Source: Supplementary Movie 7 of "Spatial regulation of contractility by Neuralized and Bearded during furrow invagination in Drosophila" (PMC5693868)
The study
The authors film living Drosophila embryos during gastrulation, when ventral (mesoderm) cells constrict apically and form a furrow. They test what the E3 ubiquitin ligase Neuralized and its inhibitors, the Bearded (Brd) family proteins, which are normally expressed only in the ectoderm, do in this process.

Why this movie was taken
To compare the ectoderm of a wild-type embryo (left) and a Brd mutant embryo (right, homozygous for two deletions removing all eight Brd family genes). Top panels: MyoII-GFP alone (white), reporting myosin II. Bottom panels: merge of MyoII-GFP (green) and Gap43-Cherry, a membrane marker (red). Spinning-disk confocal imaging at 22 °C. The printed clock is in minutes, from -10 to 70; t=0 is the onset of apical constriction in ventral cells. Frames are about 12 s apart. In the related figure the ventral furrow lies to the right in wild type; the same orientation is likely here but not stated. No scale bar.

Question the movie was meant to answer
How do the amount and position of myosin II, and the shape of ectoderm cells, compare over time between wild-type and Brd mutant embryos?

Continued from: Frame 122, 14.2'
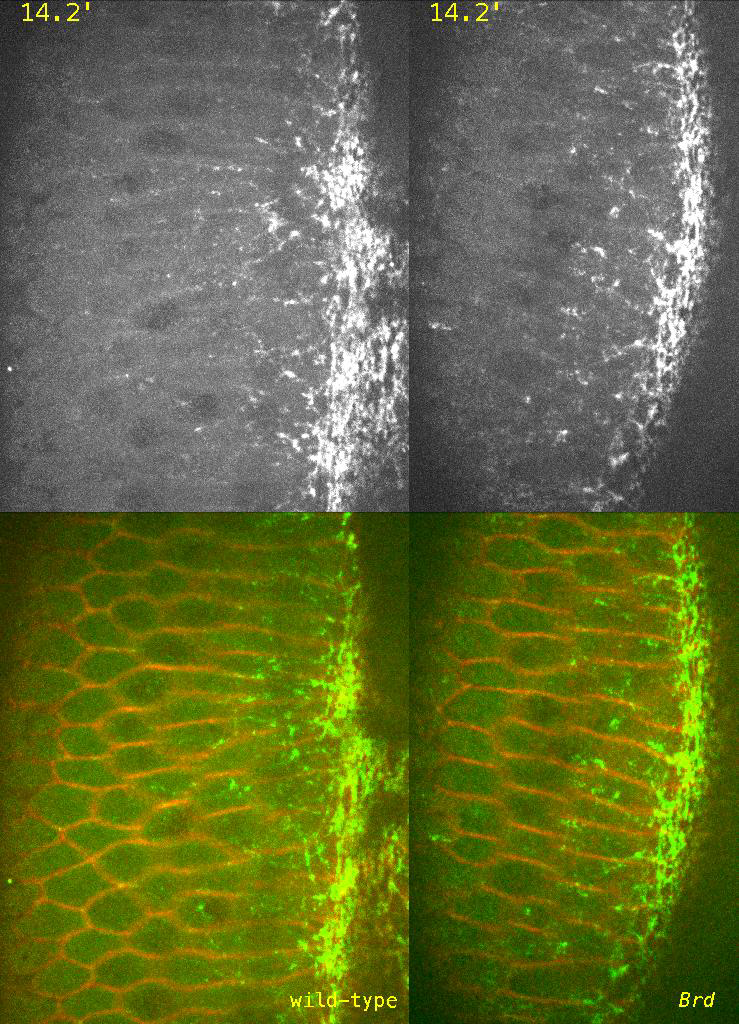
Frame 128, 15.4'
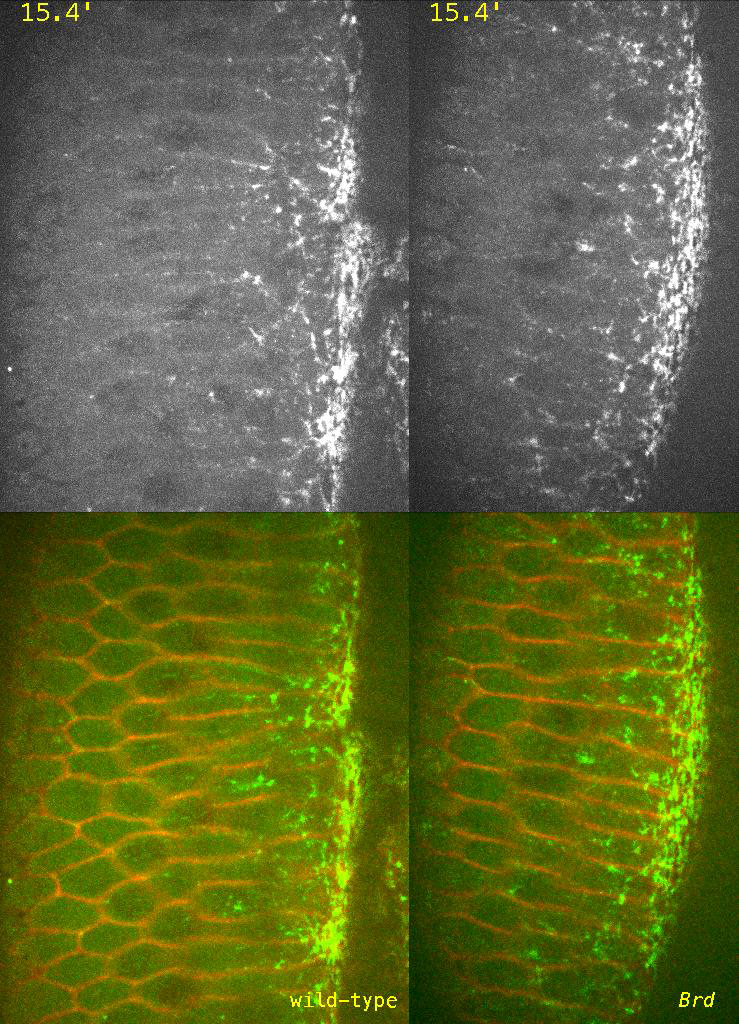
The furrow is probably taking the mesoderm out of view in wild type. The remaining myosin patches on the band's ventral side shrink and dim through this interval, leaving a thin strand network along the edge. This supports inward bending, although myosin disassembly or embryo curvature could contribute. The loosely spaced foci and short strands left dorsal to it probably lie in marginal cells still being pulled ventrally.

The mutant band changes differently. Its compact strip loosens on the dorsal side into many separate clusters, so assembled myosin grades into the stretched ectoderm. Either neighbouring cells are building their own medial myosin, plausibly through released Neuralized, or marginal cells are being drawn into the zone as the mesoderm leaves. Farther dorsally, one cell gathers a cluster by 15 minutes that compacts into a bright focus by 15.2, while another cluster, bright at 14.4, has largely dispersed by 15.4. Such pulses now recur in several mutant cells, strengthening the case for ectopic medial activity, yet wild-type cells pulse near the band too, and mutant cells remain elongated toward the furrow.

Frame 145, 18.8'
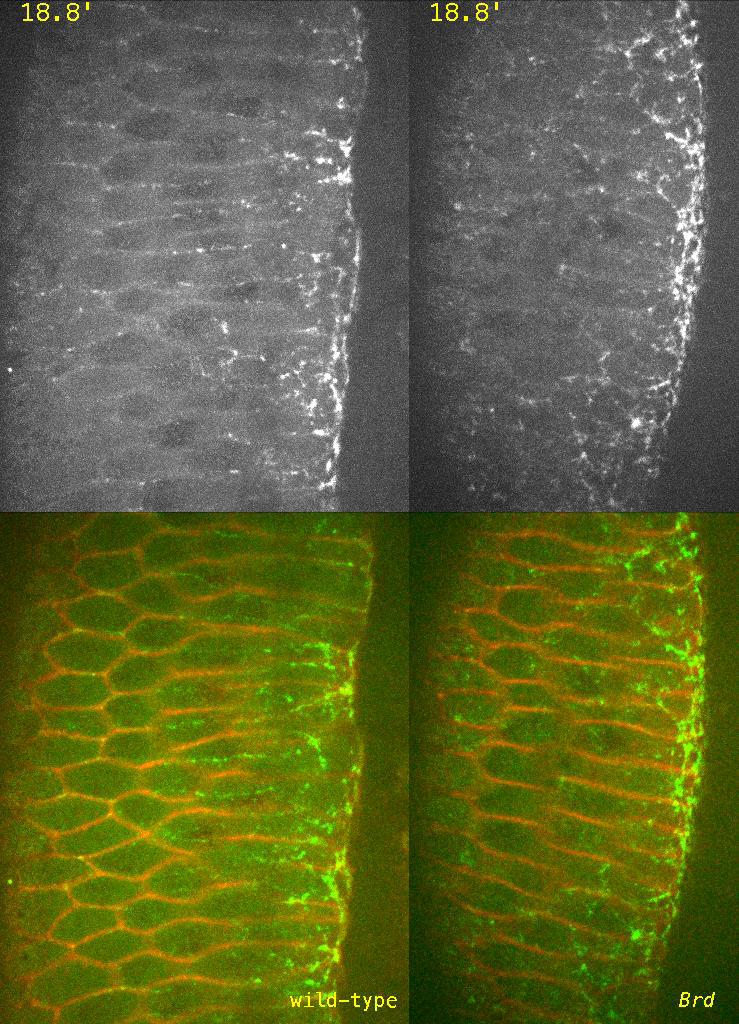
The wild-type mesoderm has now largely left view, and ectodermal myosin is starting to differ between genotypes. In wild type, the patches beyond the band fade by about 18.2 minutes and the dense band thins to sparse clusters along a smooth edge, as expected if contractile apices have gone into the furrow. Cells farther dorsally, polygonal until now, elongate ventrally, so the stretch is spreading. Faint MyoII-GFP lines and dots also appear along their long contacts, which separate anterior from posterior neighbours. In other work, these contacts gain the junctional myosin that drives germband extension; this may be its start, though I see no neighbour exchange yet.

The mutant band stays compact until about 17.6 minutes, then loosens into a branched network, so its internalization probably lags. Its stretched cells carry changing medial clusters, and by 18.8 fine foci also lie within dorsal cells, with fewer junctional lines. This better supports released Neuralized favouring medial myosin, but these cells remain elongated.

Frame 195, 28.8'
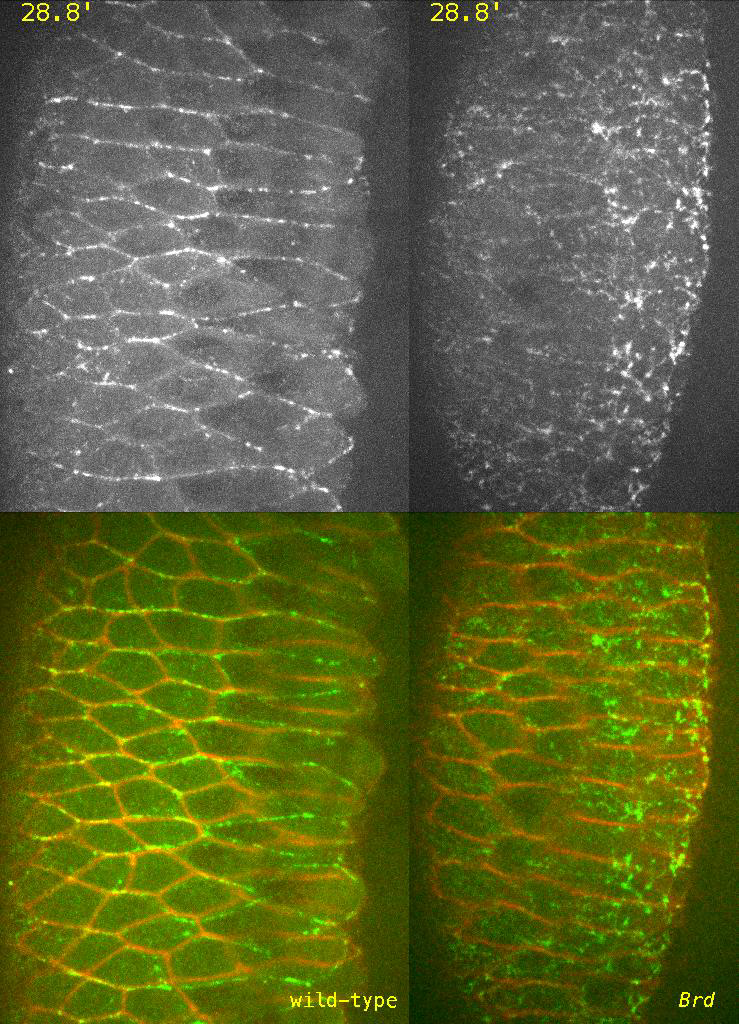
The wild-type ectoderm has switched to planar-polarized junctional contractility and is lengthening along the embryo's long axis. The last ventral myosin clusters fade by about 25.4 minutes, while MyoII-GFP builds along contacts between anterior and posterior neighbours, joining into cables several cells long by 27.2 to 28.8. Contacts between dorsal and ventral neighbours stay poorer in myosin. Over the same minutes the cells slide along the long axis and spread apart along it, reaching about 1% per minute, as in germband extension. The cables can shorten the contacts they line and so drive this, although I cannot trace a completed neighbour exchange here.

The mutant ectoderm takes a different course, with no measurable lengthening yet. Its ventral band loosens into clusters that spread across the apices of many elongated cells, and by 28.8 fine foci reach the dorsal flank, with only fragmentary junctional lines. Delayed mesoderm internalization alone no longer explains this distribution. Released Neuralized probably promotes medial-apical assembly in ectoderm, perhaps competing with junctions for myosin or its Rho1 activators. A more apical focal plane could exaggerate the contrast.

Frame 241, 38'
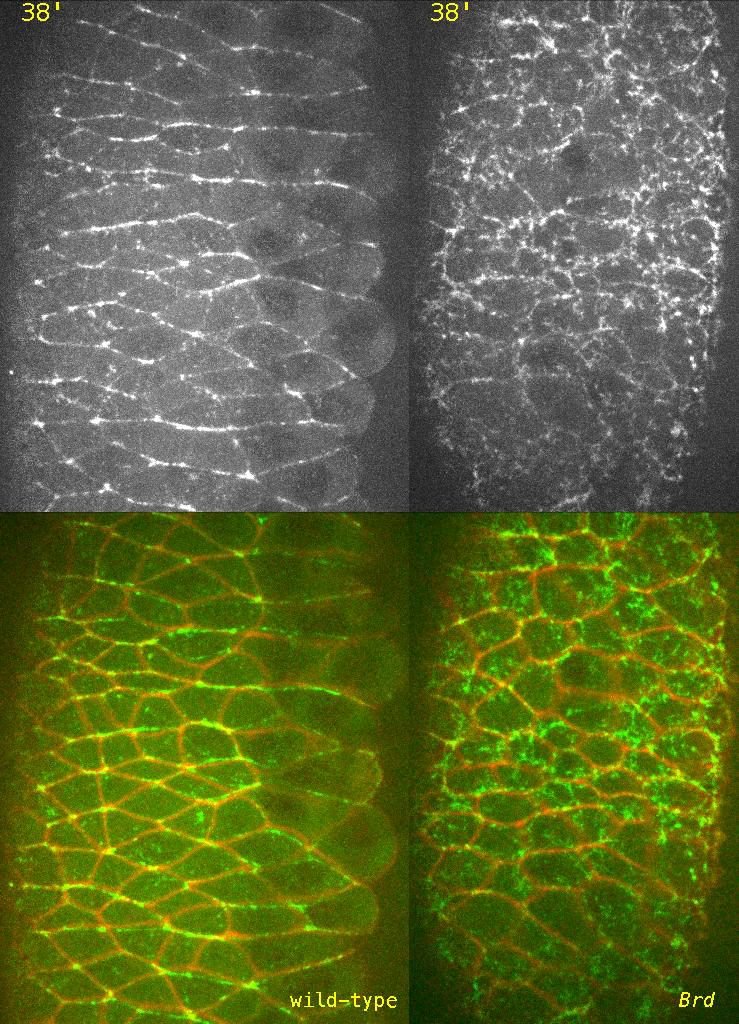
The mutant ectoderm has turned into a broadly contractile tissue. Medial MyoII-GFP clusters spread dorsally from about 30 minutes and join into networks across most apices by 35 to 38, when they cover roughly four times as much of the apex interior as in wild type. Its cells shorten strongly along the dorsoventral direction and become more polygonal: small, myosin-rich apices crowd together, while larger ones hold less myosin. Released Neuralized probably sustains this medial tension, pulling each apex inward from all sides as the ventral pull fades; contractile cells may stretch weaker neighbours. Sharp Gap43-Cherry outlines make a focal-plane artefact less likely. Mutant myosin also builds along contacts in many directions by 36 to 38, so my idea that medial assembly depletes junctions was too strong; polarity is what is weakened.

Wild-type cells also lose some stretch and apical area, but more gradually, and they keep cables between anterior and posterior neighbours with only small medial foci. Their tissue lengthens along the embryo's axis by 1 to 2% per minute, against about 0.5% in the mutant, so polarized myosin accompanies extension while medial myosin mainly shrinks apices. Along the wild-type ventral margin, large cells round up and bulge, probably entering mitosis, though no division is visible.

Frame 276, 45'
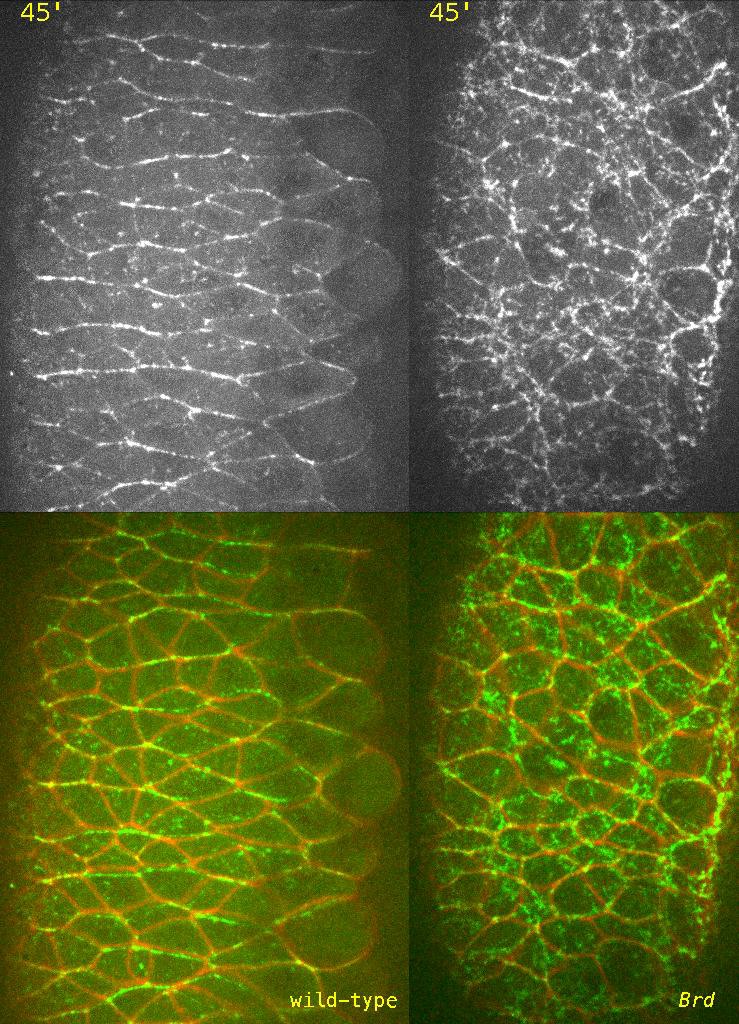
The mutant ectoderm stays broadly contractile, and tissue rich in myosin is appearing along its ventral margin. Medial MyoII-GFP clusters keep changing position. One group of small apices near the ventral side fills with myosin around 40.4 to 41.6 minutes, and another is brightest near 42.6 minutes and more dispersed by 45. Contraction therefore remains local and unsynchronized, leaving small, myosin-rich apices beside larger, poorer ones, and contacts in many directions carry myosin. From about 41.6 minutes a thick, beaded line of myosin builds along the ventral margin. It is probably the edge of the constricted mesoderm coming back to the surface, because in other work the mesoderm of Bearded mutants unfolds after starting to invaginate (PMC7054018). A tensile boundary, or embryo rolling, could look similar in this side view.

A few mutant cells, including one in mid-ectoderm from about 42.6 minutes, become large, round and nearly free of medial myosin. They are probably entering mitosis, like the bulging wild-type marginal cells, though neither shows a clear cleavage. Wild type keeps its polarized cables and goes on lengthening along the embryo's axis, at about 1% per minute.

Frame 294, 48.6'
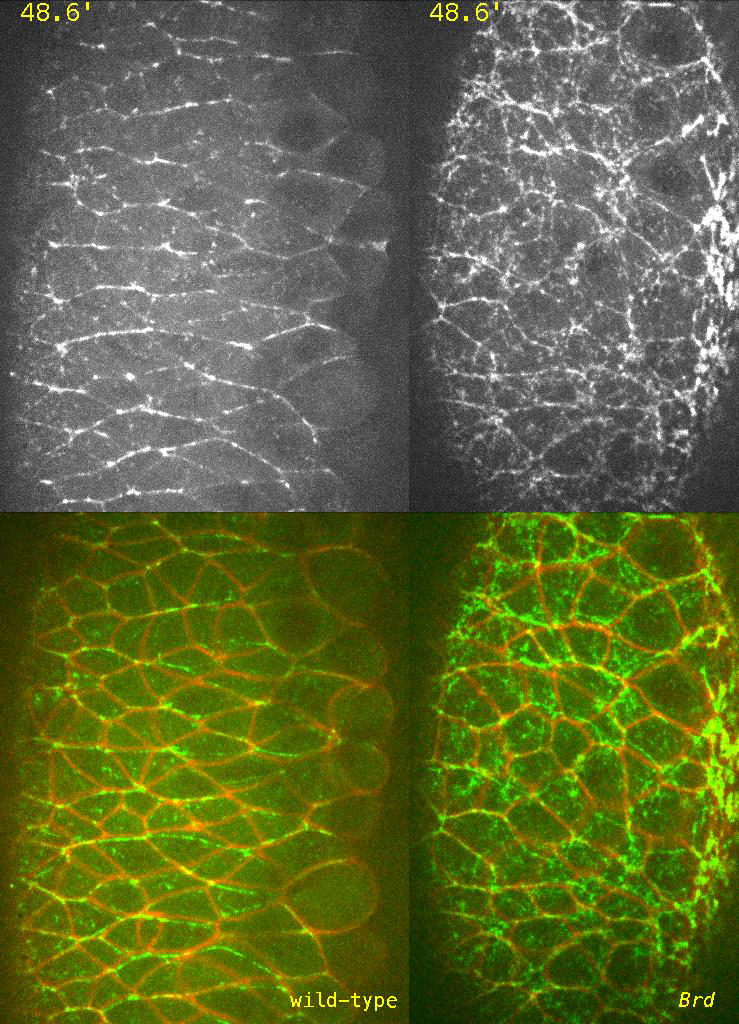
A bulging wild-type marginal cell is now dividing, which confirms my suspicion that these rounded cells were entering mitosis. MyoII-GFP gathers along its outer cortex by about 46.8 minutes, then focuses into an ingrowing wedge by 48. By 48.6 it forms a short bright line between two rounded profiles, probably daughters separated by a closing cytokinetic ring. They lie along the embryo's long axis. The rest of the wild-type ectoderm keeps its polarized cables.

In the mutant, the ventral line broadens from about 46.8 minutes into a dense strip of many very small apices filled with myosin and crowded with membrane. These are probably mesoderm cells, still constricted, lying at the surface instead of inside the embryo, so the furrow has probably unfolded. Ectoderm next to the strip also shifts slightly dorsally, as expected if it draws the strip into view, though rolling of the embryo could contribute. The ectoderm stays contractile: medial clusters keep rearranging, and a line of myosin-rich contacts strengthens across several cells, so tension is probably being transmitted between neighbours and could help pull the furrow open. The rounded mid-ectoderm cell seems to regain medial foci without cleaving, weakening my mitotic reading of it.

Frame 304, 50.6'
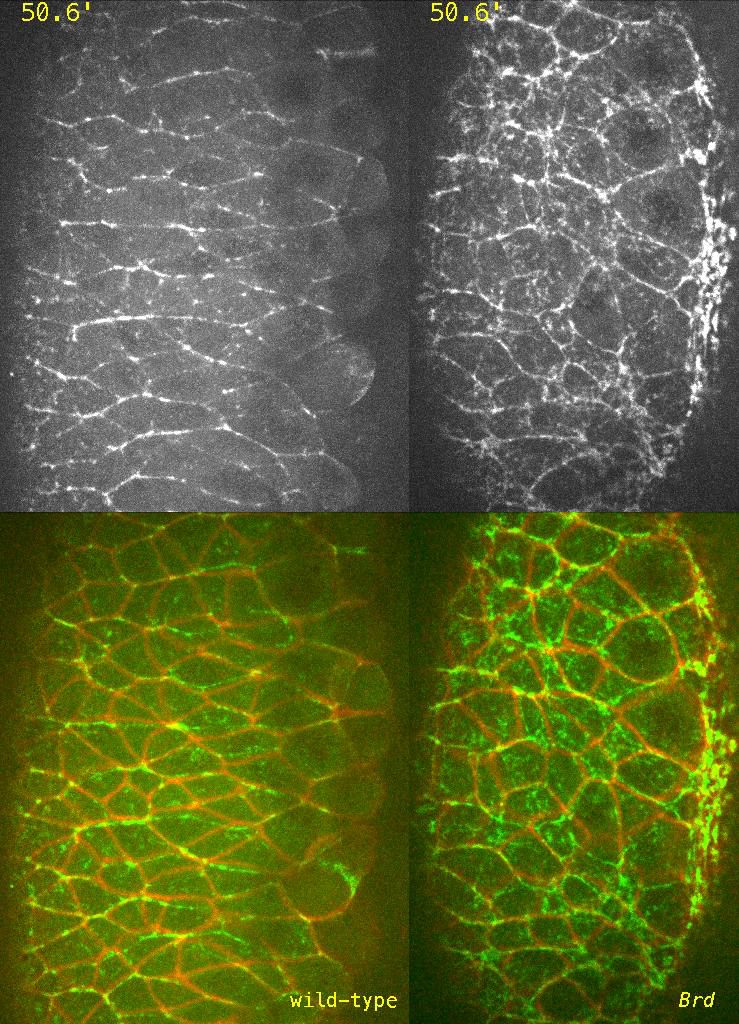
Division is spreading among the wild-type marginal cells. The daughters seen at 48.6 minutes lose the MyoII-GFP line between them but keep a Gap43-Cherry boundary, as expected when a cytokinetic ring closes and disassembles. A second short myosin line appears between large marginal cells farther along the embryo by about 49 to 49.6 minutes and brightens, probably another ring. A third, rounded cell builds a cap of myosin on its outer cortex from about 50 minutes, which becomes more focused by 50.6; it is probably starting its furrow. Such clustered timing along the ventral margin fits a mitotic domain, perhaps the mesectoderm, while the polarized cables persist dorsally.

In the mutant, the strip of small, myosin-filled apices stays at the ventral surface beside large, myosin-poor cells. The contrast fits constricted mesoderm abutting ectoderm, so the mesoderm probably still holds its apical myosin but no longer keeps the furrow closed. None of the large cells visibly cleaves; they may be mitotic but later, or weak cells stretched by neighbours. Medial clusters in smaller ectodermal apices keep rearranging. That sustained ectodermal contraction could oppose the furrow, although this movie reports myosin and shape, not force.

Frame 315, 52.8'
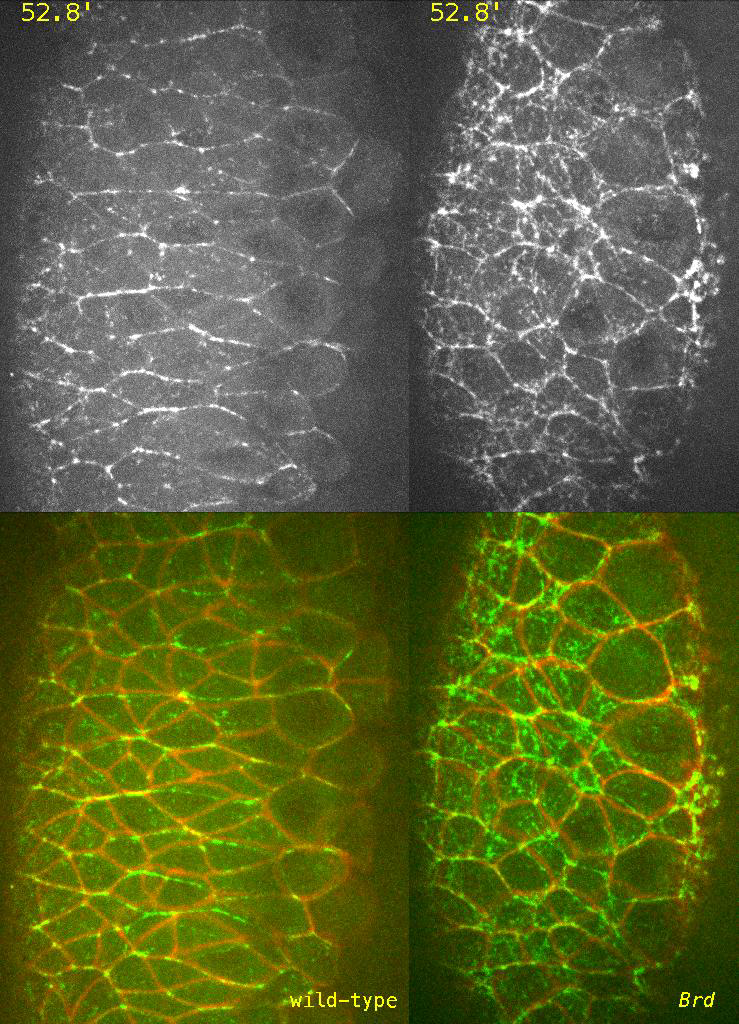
The mutant ectoderm is becoming more uneven as small apices keep contracting beside large, rounding cells. In mid-ectoderm, MyoII-GFP concentrates over and around one already small apex by about 51.4 minutes, and that apex is narrower by 52.8, probably because medial and junctional myosin are shrinking it together. Several ventral cells instead become rounder and smoother, with mostly diffuse myosin. This strengthens the case that they are entering mitosis, although none cleaves and stretching by contractile neighbours could contribute.

The ventral strip is now seen as separate rounded, myosin-filled profiles, and most of them leave view by 52.8. They are probably constricted mesoderm apices, some perhaps blebbing. Their loss need not mean that the furrow has closed again: the neighbouring large cells bulge as they round, and the strip may simply drop below the imaged plane.

In wild type, the third cell's cap is brightest around 51 to 51.4 minutes, then narrows and fades by 52.8. This fits a brief cytokinetic ring, but I cannot trace two daughters. More marginal cells round up, while polarized cables persist dorsally.

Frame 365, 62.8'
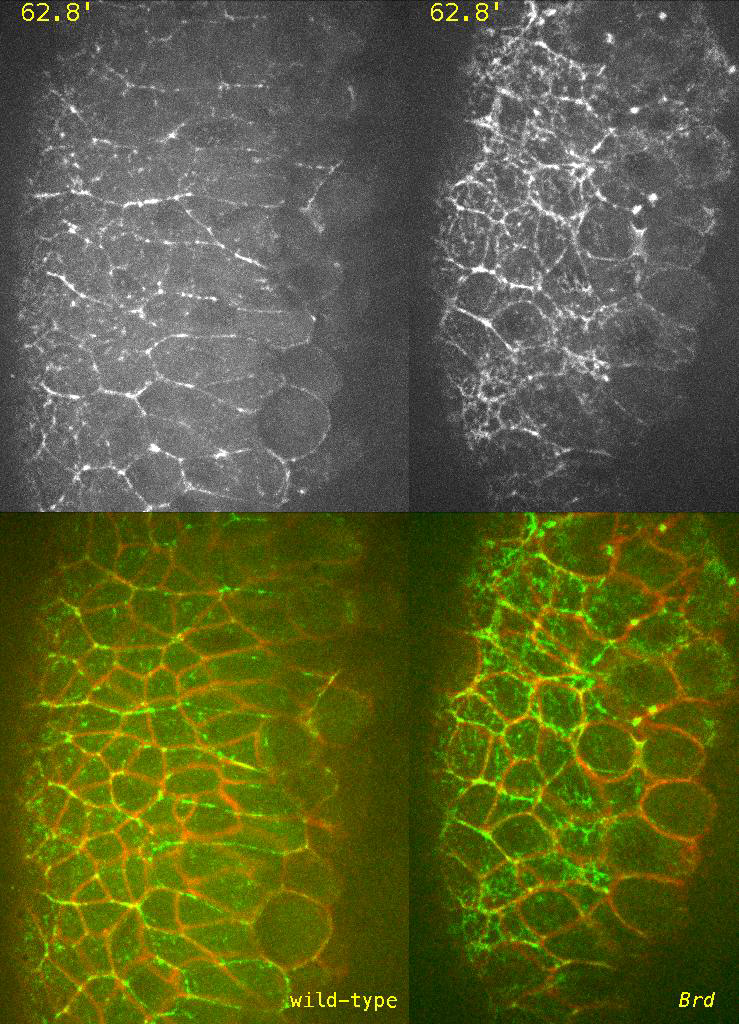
Some of the mutant's large ventral cells are now dividing, which settles my doubt about whether they were rounding for mitosis or being stretched. By 57.8 minutes, MyoII-GFP forms a bright wedge and line between two profiles where one large round cell had been. A second cell builds a line at 59 and has pinched by 60.2. A third builds one across its middle by about 61, and by 62.8 this has shrunk to a small focus between two rounded daughters, as a closing cytokinetic ring would. These last daughters lie dorsal and ventral to each other, unlike the first wild-type pair, perhaps because tension or shape orients spindles differently. Losing Brd therefore does not block cytokinesis, though these mutant divisions come later.

Elsewhere in the mutant, medial clusters persist in small apices squeezed between rounder cells, so contraction remains uneven. Its ectoderm, which had been sliding along the embryo's long axis, reverses direction from about 55 minutes, and lengthening stops by 60; extension may be failing, although movement of the whole embryo would also reverse the slide. In wild type, marginal patches of myosin suggest further divisions. The cables become shorter and less polarized as ectoderm cells lose their stretch and several round up, possibly entering mitosis or relaxing.

